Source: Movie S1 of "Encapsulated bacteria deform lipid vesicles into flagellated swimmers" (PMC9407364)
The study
The authors enclose a smooth-swimming E. coli strain (AD83, cheY deleted) in giant unilamellar vesicles made of POPC lipid, and study how the bacteria and the membrane act on each other. The inner medium is LB with sucrose and the outer medium is glucose solution. Vesicles settle near a BSA-treated glass bottom; in many samples controlled evaporation was used to soften them.

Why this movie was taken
It is part of the basic description of whole vesicles with bacteria inside, followed over minutes. Single panel, greyscale, apparently phase contrast; no fluorescence is shown, although the bacteria express eGFP and the membrane carries a dye. The blue and red lines are added graphics, not objects; the legend does not explain them, but they are probably computer tracks. Weak residual flow can make objects drift. The methods give 1 frame per second for 250 s for this kind of recording, which fits the 250 frames; playback is accelerated 10x. Scale bar 20 µm. The exact degree of deflation is not stated.

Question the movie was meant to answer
How do vesicles enclosing motile bacteria behave over a few minutes, and do they differ from other objects in the field?

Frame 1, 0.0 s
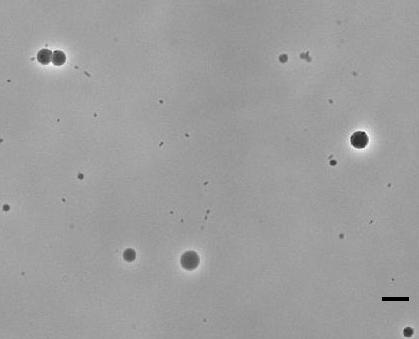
The system is a motile bacterium sealed in a soft lipid shell. E. coli lacking cheY makes no CheY signal to reverse its flagellar motors, so they turn counterclockwise, the flagella stay bundled and the cell swims in long runs without tumbling. Inside a closed vesicle such a swimmer soon reaches the wall, and bacteria are known from other work to follow curved surfaces. The POPC bilayer is fluid and bends easily but resists stretching; deflation frees excess area that a pushing cell could deform. Since the bacterium also drives fluid backward, its thrust on the membrane may largely cancel within the vesicle, so whether the whole vesicle can move is the open question.

At the start, several round vesicles about 9–15 µm across lie scattered, two of them touching. Their sucrose-rich lumen, denser than the glucose medium, makes them sink and look dark. The isolated dark vesicle has a mottled interior and a dark body at its rim, which suggests enclosed bacteria. Small bodies already lie outside some vesicles: three in a row beyond the larger pale one, a short body and a rod beyond the touching pair. They could be cells in membrane tubes or chance neighbours; other specks are probably free bacteria, tiny vesicles or lipid debris. One frame cannot show who is swimming.

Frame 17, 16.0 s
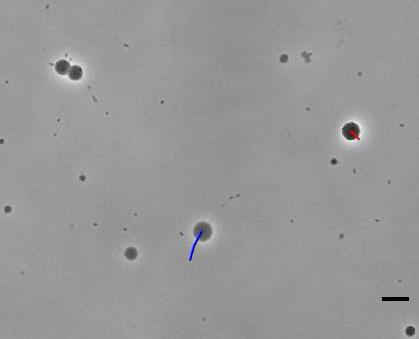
The large pale vesicle is being carried in one direction, and the bacteria are probably towing it. It travels about 23 µm in 16 s (about 1.5 µm/s), while its smaller pale neighbour and other bystanders shift only 1–2 µm, so a shared flow cannot explain it. A row of three small bodies stays ahead of it, the front one about 38 µm from its centre, and swings about 19° clockwise as the vesicle's path bends the same way. I infer that swimmers have pulled a thin membrane tube from the vesicle and remain inside it; a very faint thread runs from the vesicle to the row, at the limit of what the contrast shows. Flagella wrapped closely by a tube could push on the outside fluid through the membrane, giving net thrust.

The touching pair behaves alike, moving about 16 µm along its own line of bodies, which also turns clockwise. The mottled vesicle moves about 9 µm toward a single rod-shaped body that keeps about 35 µm ahead of its centre and swings about 26° counterclockwise. One cell on a tube probably tows it, which would fit its lower speed.

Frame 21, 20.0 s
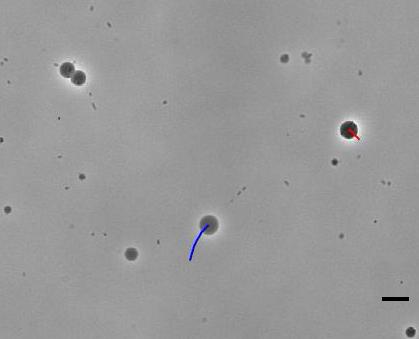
The pale vesicle is still being towed, steadily and without visible slowing. It covers about 6.5 µm in 4 s (1.6 µm/s), directly toward its row of bodies, whose tip stays about 37 µm from its centre, so the tube is neither lengthening nor retracting noticeably.

A free bacterium can probably be followed crossing the medium at 17–19 µm/s, roughly ten times faster, confirming that some specks are swimmers. Unattached cells would leave the vesicle behind; holding this distance favours a mechanical link. Stokes drag on a 14 µm sphere at this speed is about 0.2 pN, more near the glass, against a measured E. coli thrust of about 0.57 pN (cited in PMC4438609), so one or a few cells could suffice.

The touching pair advances about 4–5 µm and rotates clockwise as its leading rod-like body swings the same way, consistent with an off-axis pull that reorients them. The mottled vesicle creeps about 2 µm behind its single rod, which stays about 35 µm ahead and swings another 10° counterclockwise. The small pale neighbour barely moves.

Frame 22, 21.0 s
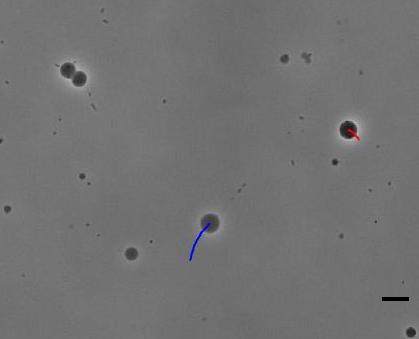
The bacteria ahead of the large pale vesicle still move with it as a unit, which is what a mechanical link requires. In this second the vesicle advances about 1.6 µm while the two leading bodies advance about 2 µm, staying roughly 38 µm from its centre and about 5 µm apart. A rod-shaped cell in the open medium, if it is the same one in both frames, covers about 15 µm, so unattached swimmers would have left the vesicle behind. The row's length is steady, so the bacteria are probably pulling against drag and membrane tension without drawing out more tube.

The row tilts counterclockwise by only about 2°, which may be wobble rather than an end to its earlier clockwise swing. The touching pair shifts less than 1 µm, toward its own leading rod. The mottled vesicle advances about 0.5 µm behind its single rod, which holds about 35 µm ahead of its centre, and the smaller pale neighbour hardly moves. The whole image is dimmer, so the vesicles' darker look does not indicate a change in contents.

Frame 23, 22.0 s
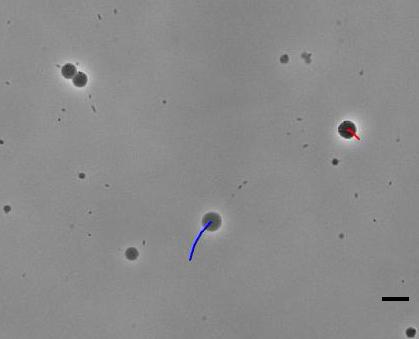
The bacteria keep towing the large pale vesicle, and the row now looks like one connected string. The vesicle advances about 2 µm toward the two leading bodies, which move about 2.5 µm with it, and the tip stays about 38 µm from its centre. A fainter third body holds its place behind them, about 25 µm from the centre. Such fixed spacing suggests several cells confined in one membrane tube, although a shared external tether remains possible.

The vesicle-to-tip line turns by only 1–2°, while the axis joining the two leading bodies tips about 9° clockwise. If real, this is a local bend at the front, probably a flexible tube wobbling as flagella turn.

The touching pair creeps nearly 1 µm toward its own row. The mottled vesicle shifts about 0.7 µm toward its own leading rod, which moves with it about 36 µm ahead, so a single towing cell probably explains its slower motion. The small pale neighbour barely moves, which argues against strong common drift.

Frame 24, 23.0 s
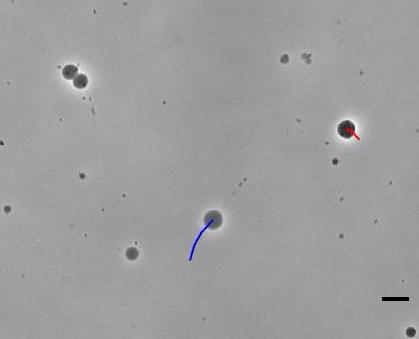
The bacteria keep towing the large pale vesicle at an unchanged pace, so their thrust probably still just balances viscous drag. The vesicle advances about 1.7 µm and the two leading bodies about 2 µm, with the tip again about 37 µm from its centre; the tube is neither growing nor retracting measurably. The front pair's axis tips back by a few degrees, so the local bend noted at 22 s was probably wobble.

The touching pair moves about 1 µm, and its small body and leading rod move about 1.7 µm the same way, with the rod swinging clockwise. This continues the towing and turning seen earlier. A new body beside that row is probably a free swimmer passing, not another cell in the line: one disappears about 17 µm away, a plausible one-second swim.

The mottled vesicle creeps about 0.7 µm, still following its single rod about 35 µm ahead, and the small pale neighbour hardly moves.

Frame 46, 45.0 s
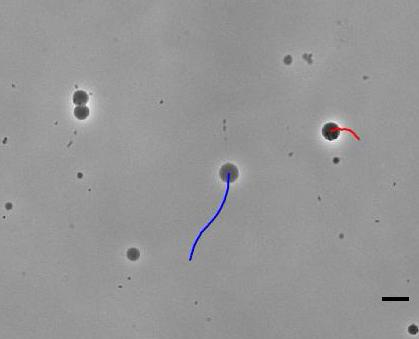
The attached bacteria are steering the large pale vesicle as well as pulling it. It travels about 36 µm in 22 s, still at roughly 1.6–1.7 µm/s, while the row swings about 43° counterclockwise and the vesicle's heading turns with it. The tip remains about 37–38 µm from its centre. A thin dark thread now joins the vesicle to the third body, and it stays in line as the row swings. It is probably the membrane tube, though a flagellar bundle inside could add to it. The earlier clockwise swing has reversed, and the small tilt at 21 s may have been its start.

The touching pair turns the other way, about 45° clockwise, while covering about 21 µm behind its own row, whose rod stays about 24 µm from the leading vesicle. Small bodies at the rear rim rotate with the pair, so they are probably attached cells or buds. Opposite turns argue against a common flow; each row probably follows its own bent tube and flagellar forces.

The mottled vesicle moves about 11 µm, opposite to the slight drift of distant vesicles (1–2.5 µm). Its leading rod stays 33–36 µm ahead and swings about 39° counterclockwise, so this single cell probably pulls and steers it.

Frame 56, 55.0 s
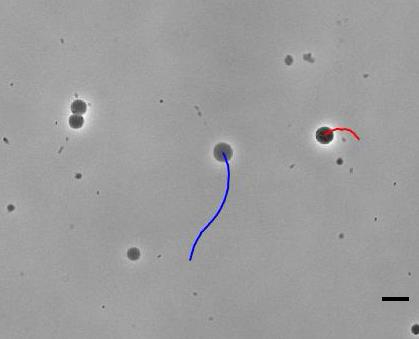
The bacteria keep towing and steering the large pale vesicle. It advances about 16 µm in 10 s, still near 1.6 µm/s, while its row swings smoothly another 25° counterclockwise. The vesicle's heading follows, from almost in line with the old row to nearly in line with the new one. The tip stays about 38 µm and the faint third body about 25 µm from the vesicle's centre, so the string turns almost as one piece, as expected for cells sharing one membrane tube. Near a wall, E. coli are known to swim in circles of one handedness. The touching pair again turns clockwise, by about 15°, while moving 7–8 µm behind its own row, so this wall effect alone cannot explain the steering. Tube bend or uneven flagellar thrust probably contributes.

The mottled vesicle moves about 6 µm, and its path curves counterclockwise as the rod ahead of it, still 33 µm from its centre, swings about 14° the same way. Several nearly passive objects drift the opposite way by up to about 2.5 µm, so this too is active towing, probably by the one cell.

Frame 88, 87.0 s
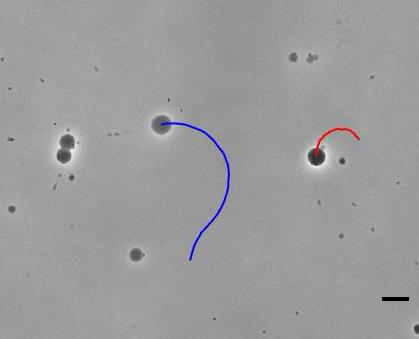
The bacteria keep towing the large pale vesicle while bending its course into a broad arc. It advances about 50 µm in 32 s, still near 1.6 µm/s, as its row swings another 70° or so counterclockwise, a turning rate close to before. The tip stays about 38–39 µm from the vesicle's centre, so thrust and drag remain balanced and the tube keeps its length.

The touching pair stops rotating, and its row slowly swings about 12° counterclockwise, ending the earlier clockwise turn. It moves about 27 µm with its rod still 24 µm ahead. The mottled vesicle travels about 17 µm behind its single rod, which swings about 50° counterclockwise at a steady 33 µm. A small body also becomes clear at the vesicle's trailing rim by about 80 s, without a marked change in speed, so it is probably cargo rather than the driver. The shared handedness of the two single vesicles makes the wall-circling effect a more plausible contributor, but the pair's earlier clockwise turn shows it cannot act alone.

As the pair's row passes, a small nearby vesicle shifts about 5 µm toward its path, against the slight opposite drift. Swimming E. coli draw fluid in from their sides, which probably contributes.

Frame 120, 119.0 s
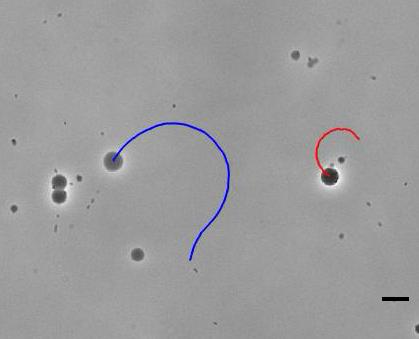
The bacteria keep towing the large pale vesicle round its arc: it travels about 46 µm in 32 s, slightly slower than before (about 1.45 µm/s), while its row swings another 50° counterclockwise. The tip still lies 38–39 µm from the vesicle's centre, so the tube keeps its length.

The touching pair moves about 30 µm behind its row and turns counterclockwise by roughly 10°. The mottled vesicle covers about 18 µm on its own tighter counterclockwise arc, behind the single rod that swings about 50° at 33–35 µm. All three now share a handedness, strengthening wall-induced circling as a contributor; E. coli near glass circle clockwise seen from the liquid (PMC4438609), hence counterclockwise through the glass.

The small vesicle between the two rows probably reports their flows. It first moves about 8 µm away from the pair, more than the background drift. That is also toward the pale vesicle's approaching row, so inflow toward the second row or displacement by the passing pair could cause it. As the pale vesicle's row passes, it jumps about 4 µm backward relative to that row's travel, probably in flagellar backflow, then partly returns.

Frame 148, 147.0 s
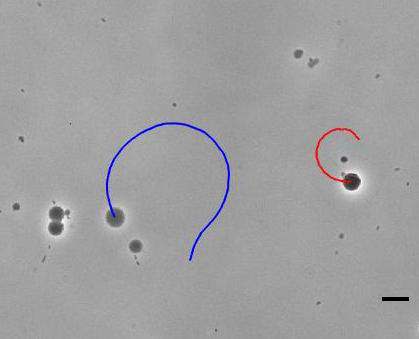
The bacteria towing the large pale vesicle now pass directly over or under its smaller pale neighbour and probably drive a flow across it. The neighbour stays nearly still until about 138 s, then drifts about 4 µm toward the arriving row by 144 s. From about 142 s the front cells overlap its outline, and by 146–147 s they emerge on its far side, while it moves about 6 µm in 3 s, opposite to the row's travel. Contact dragging should carry it forward; moving backward fits flagellar backflow and cells whose flagella trail toward the vesicle they tow. Towing stays steady (about 42 µm, 1.5 µm/s, tip still 38 µm ahead), while the row swings another 55° counterclockwise.

The touching pair advances about 23 µm, but its row bends about 14° clockwise, so the shared handedness I noted at 119 s was temporary. The small vesicle beside the pair now travels about 26 µm with it and closes in. It is probably stuck, tethered or self-propelled, so it was a less reliable flow reporter than I assumed.

The mottled vesicle continues counterclockwise for about 17 µm behind its single rod, still 35 µm ahead, while the small body at its trailing rim turns with it.

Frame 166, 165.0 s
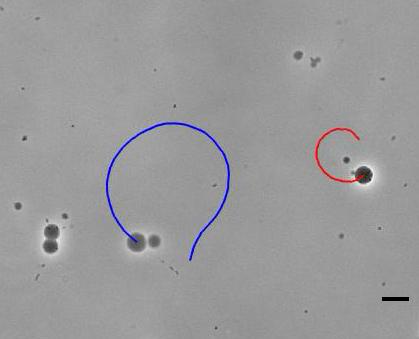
The bacteria towing the large pale vesicle have brought it almost against its smaller neighbour, and the neighbour is displaced rather than captured. It slips sideways and slightly backward until about 153 s, then moves forward and aside at about 0.8 µm/s as the larger vesicle closes in, leaving their centres 13–14 µm apart, nearly touching. Backflow alone no longer explains its motion; fluid pushed ahead of the big vesicle, or the sweeping tube, probably contributes. Towing barely suffers: about 24 µm at 1.4 µm/s, while the row swings 27° further counterclockwise and its tip stays 38 µm ahead.

The touching pair advances 14 µm, its rod still about 24 µm ahead. The small vesicle beside it moves only 3–4 µm and is left behind, so it was not firmly stuck or tethered as I suggested.

The mottled vesicle travels 10 µm round its arc as its leading rod swings about 35° counterclockwise at 35 µm. Its rim body keeps to the rear side and turns with it; with a towing cell in front, this body need not be pushing and may be carried along.

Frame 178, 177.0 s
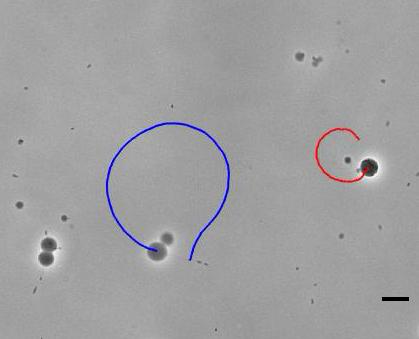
The vesicle towed by bacteria now pushes its smaller neighbour aside without binding it. By about 169 s their centres are just under 13 µm apart, close to the sum of their radii, and they stay there while the neighbour shifts from in front toward the flank at about 0.8 µm/s. The line between them turns about 33° from 169 to 177 s, roughly twice the row's own swing, so the neighbour is rolling or sliding round rather than stuck on. A thin water film between POPC bilayers probably allows this, making pushing by the large vesicle a simpler cause than the sweeping tube I suggested.

The load hardly affects towing: 17 µm in 12 s (1.4 µm/s), tip still 38 µm ahead, row swinging 22° further counterclockwise.

The touching pair advances about 10 µm behind its row, with a small body trailing at a fixed distance from its rear, supporting attachment there. The mottled vesicle covers 7 µm behind its single rod, which swings about 17° counterclockwise and stays 35 µm ahead, while the rim body keeps to the rear. The curving path thus follows the leading cell.

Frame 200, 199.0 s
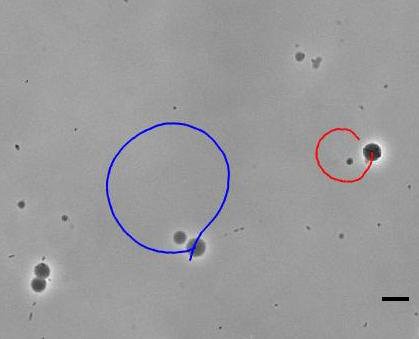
The towed vesicle now slides past its smaller neighbour, and the two membranes begin to separate. The neighbour goes round from ahead of the flank to behind it: the line joining their centres turns about 95° counterclockwise while the row swings only about 36°. Their spacing widens slowly from about 13 to 14–15 µm, which argues against firm adhesion. Yet the neighbour keeps creeping forward at about 0.4 µm/s after passing the flank, so the pushing I favoured at 177 s is not enough; viscous drag through the thin fluid gap, or weak stickiness, probably carries it along.

Towing continues (about 30 µm, 1.4 µm/s, tip still 37–38 µm ahead), nearly closing a loop about 90 µm across and crossing the vesicle's early path. The mottled vesicle moves nearly 12 µm round a counterclockwise loop about 40 µm wide, its single rod swinging about 36° at 34–35 µm. The touching pair advances 20 µm, its row swinging only about 6° counterclockwise, so steering still differs between vesicles near the same glass.

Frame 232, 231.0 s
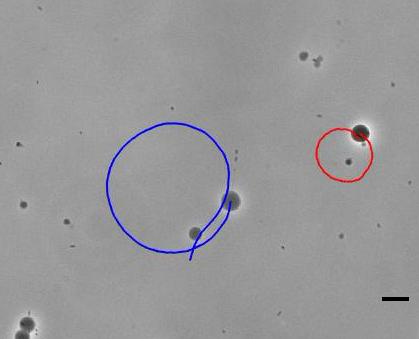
The bacteria still tow the large pale vesicle, and its smaller neighbour now falls behind in its wake. The neighbour keeps following, but slows from about 0.7 to 0.1 µm/s as their centres separate from 14 to 36 µm. That gradual decay fits fluid dragged along by the large vesicle and makes the stickiness I offered at 199 s less likely.

The large vesicle covers about 44 µm (1.4 µm/s), its tip near 37 µm, as the row swings 61° counterclockwise into a second lap. The mottled vesicle moves 17 µm behind its single rod, 33–34 µm ahead, and closes its first loop in about 230 s. Both turn at roughly 1.5–2° per second despite very different speeds, so the slower one draws the smaller circle. Wall-induced rotation probably contributes. One visible cell against three could explain much of the speed difference.

The touching pair advances about 41 µm, speeding up from about 1.0 to 1.4 µm/s near 210 s without visible cause, and turns only slightly as its row leaves view. Its trailing body stays 9 µm behind, so it is probably attached.

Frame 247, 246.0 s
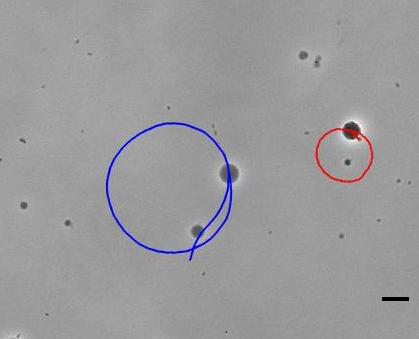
The bacteria towing the large pale vesicle now repeat their first lap, so their steering is persistent rather than random. The vesicle covers about 20 µm in 15 s (1.4 µm/s), merging onto its earlier path as the row swings another 24° counterclockwise, its tip still 37 µm ahead. A lasting tube bend, uneven flagellar thrust and the nearby wall probably combine to set this curve.

The mottled vesicle also retraces its loop, moving about 8 µm while its leading rod swings about 26° counterclockwise, 32 µm ahead. A speck inside that loop shifts less than 1 µm, arguing against a local vortex carrying the vesicle and for towing by the attached cell. The rim body stays at the rear.

The small pale neighbour creeps another 2–3 µm after the large vesicle, although their centres are now 48–49 µm apart. Forward-dragged fluid may contribute, but background shifts reach about 1 µm, so this no longer clearly reports the wake. The touching pair keeps moving at about 1.3 µm/s until it has almost entirely left view.

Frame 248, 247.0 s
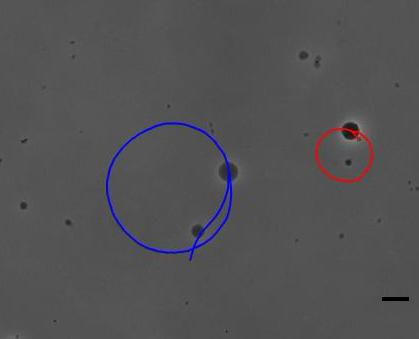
The attached bacteria keep towing at full pace four minutes into the recording, so the proton motive force that drives their flagellar motors has probably not run down. In this second the large pale vesicle advances about 1.5 µm and the two leading bodies about 2–3 µm. The tip stays about 37 µm from its centre, and the row tilts about 2° counterclockwise, close to the turning rate of the whole lap though no larger than earlier one-second wobble. Several specks in the open medium change position by roughly 5–20 µm, which would fit bacteria still swimming freely, but matching them between only two frames is uncertain.

The mottled vesicle moves about 0.5 µm along its old loop behind its single rod, still 32 µm ahead, while the speck inside that loop shifts slightly the other way, again arguing against a flow carrying both. The small pale neighbour does not measurably move, so no wake effect from the departing vesicle is detectable now. The whole field is dimmer, so the vesicles' darker look does not report a change in contents.

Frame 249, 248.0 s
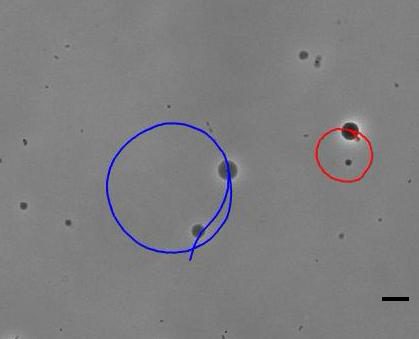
The bacteria keep towing the large pale vesicle and bending its course to the same side. In one second the vesicle advances about 1 µm and the leading tip about 2 µm, still 37–38 µm from its centre, so thrust is probably still balanced by drag. The vesicle-to-tip line turns only 2–3° counterclockwise, while the axis joining the two front bodies tips by roughly 10–15° the same way. If this is more than position error, the front of the string flexes more than its base, as a soft membrane tube holding separate cells could.

A small elongated body far from the vesicles swings through a large angle while shifting only 1–2 µm. It could be a pair of cells or a cell held by its flagella, but one interval cannot separate motor-driven rotation from tumbling by diffusion. The mottled vesicle shifts less than 0.5 µm behind the rod that leads it, and the small pale neighbour does not measurably move.

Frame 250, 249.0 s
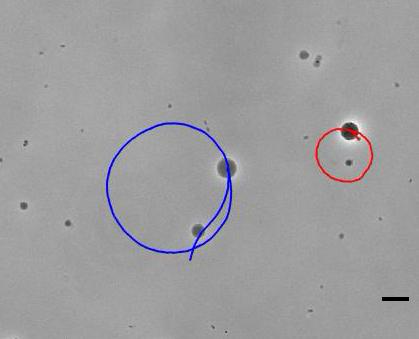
The bacteria are still towing the large pale vesicle when the recording ends, with no sign of weakening after more than four minutes. In this last second the vesicle advances nearly 2 µm, its two leading bodies move about the same distance, and the tip stays about 37–38 µm from its centre. The whole row turns only about 2° counterclockwise. The axis joining the two front bodies tips back clockwise by a few degrees, so the front flexing I noted at 248 s was probably transient wobble or position error rather than sustained bending.

The mottled vesicle shifts about 0.5 µm, with its single rod still leading about 32 µm ahead, while the small pale neighbour and the distant vesicles hardly move, so shared drift cannot explain the towing. The nearly constant spacing in both vesicles over more than a full lap makes a lasting mechanical link very likely. The faint thread toward the cells supports a membrane tube, whose length is probably set by tension and thrust. Whether the membrane really encloses each cell cannot be seen without the dye.

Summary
Smooth-swimming E. coli probably drive these vesicles from membrane tubes. A cell pushing inside a closed sphere gives little net thrust, but flagella tightly wrapped by a tube can push on the outside fluid. Small bodies stay at fixed distances ahead of all three moving objects. A faint dark thread joins the bodies to the large pale and the mottled vesicle; it is probably the tube.

The large pale vesicle travels at 1.3–1.7 µm/s throughout behind three bodies, the tip 37–39 µm from its centre. It curves clockwise until about 20 s, then counterclockwise, nearly closing a 90 µm loop by 199 s and entering a second lap. Between about 142 and 231 s its cells cross a smaller neighbour, and the vesicle displaces that neighbour, passes it and leaves it behind without lasting adhesion. The touching pair follows its own row at roughly 0.8–1.4 µm/s, turning both ways, and has nearly left by 246 s. The mottled vesicle follows one rod-shaped cell 32–36 µm ahead at about 0.55 µm/s and closes a 40 µm loop near 231 s. Towing has not weakened at 249 s.

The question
The movie answers the behavioural question clearly: three objects, the large pale vesicle, the mottled vesicle and the touching pair, move persistently along curved paths for minutes, while several others mostly drift or are pushed. Comparing 0, 119 and 231 s shows this best: distant vesicles shift about 15 µm in all (roughly 0.06 µm/s), against about 0.55 and 1.5 µm/s for the two circling vesicles. Opposite turns at 45 s exclude one shared flow.

It supports the cause well but not completely. Leading cells hold their distance at 23, 119 and 249 s, and turn as the path turns. Dark bodies also change place inside the pair and the mottled vesicle, so these probably enclose bacteria; the pale vesicles show none. Without membrane fluorescence, whether the bilayer encloses each leading cell cannot be confirmed here, although a fluorescence movie of the same study shows cells spaced along one membrane tube.

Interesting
First, the tube's length stays nearly constant for four minutes although its cells keep swimming. Thrust may balance membrane tension and drag, or no spare membrane may remain. I am confident of the spacing, fairly confident of the tube. Imaging membrane dye with eGFP, then changing tension osmotically or cutting the tube by laser, would test this.

Second, the pale and mottled vesicles circle the same way at about 1.5–2° per second despite a threefold speed difference, while the pair turns both ways. Flagellar counter-rotation near glass may set the handedness and tube shape may modify it. Confidence is low with three objects; many vesicles could be tracked at different heights above the glass.

Third, one visible cell pulls the mottled vesicle at about 0.55 µm/s, and three pull the slightly larger pale one at about 1.5 µm/s. Thrust may therefore add up cell by cell along a tube. Confidence is low with two vesicles; counting eGFP cells per tube in many vesicles, and stopping the motors with a protonophore such as CCCP, would test it. A small body at the mottled vesicle's rear becomes clear only by about 80 s without a marked speed change, so it is probably cargo.

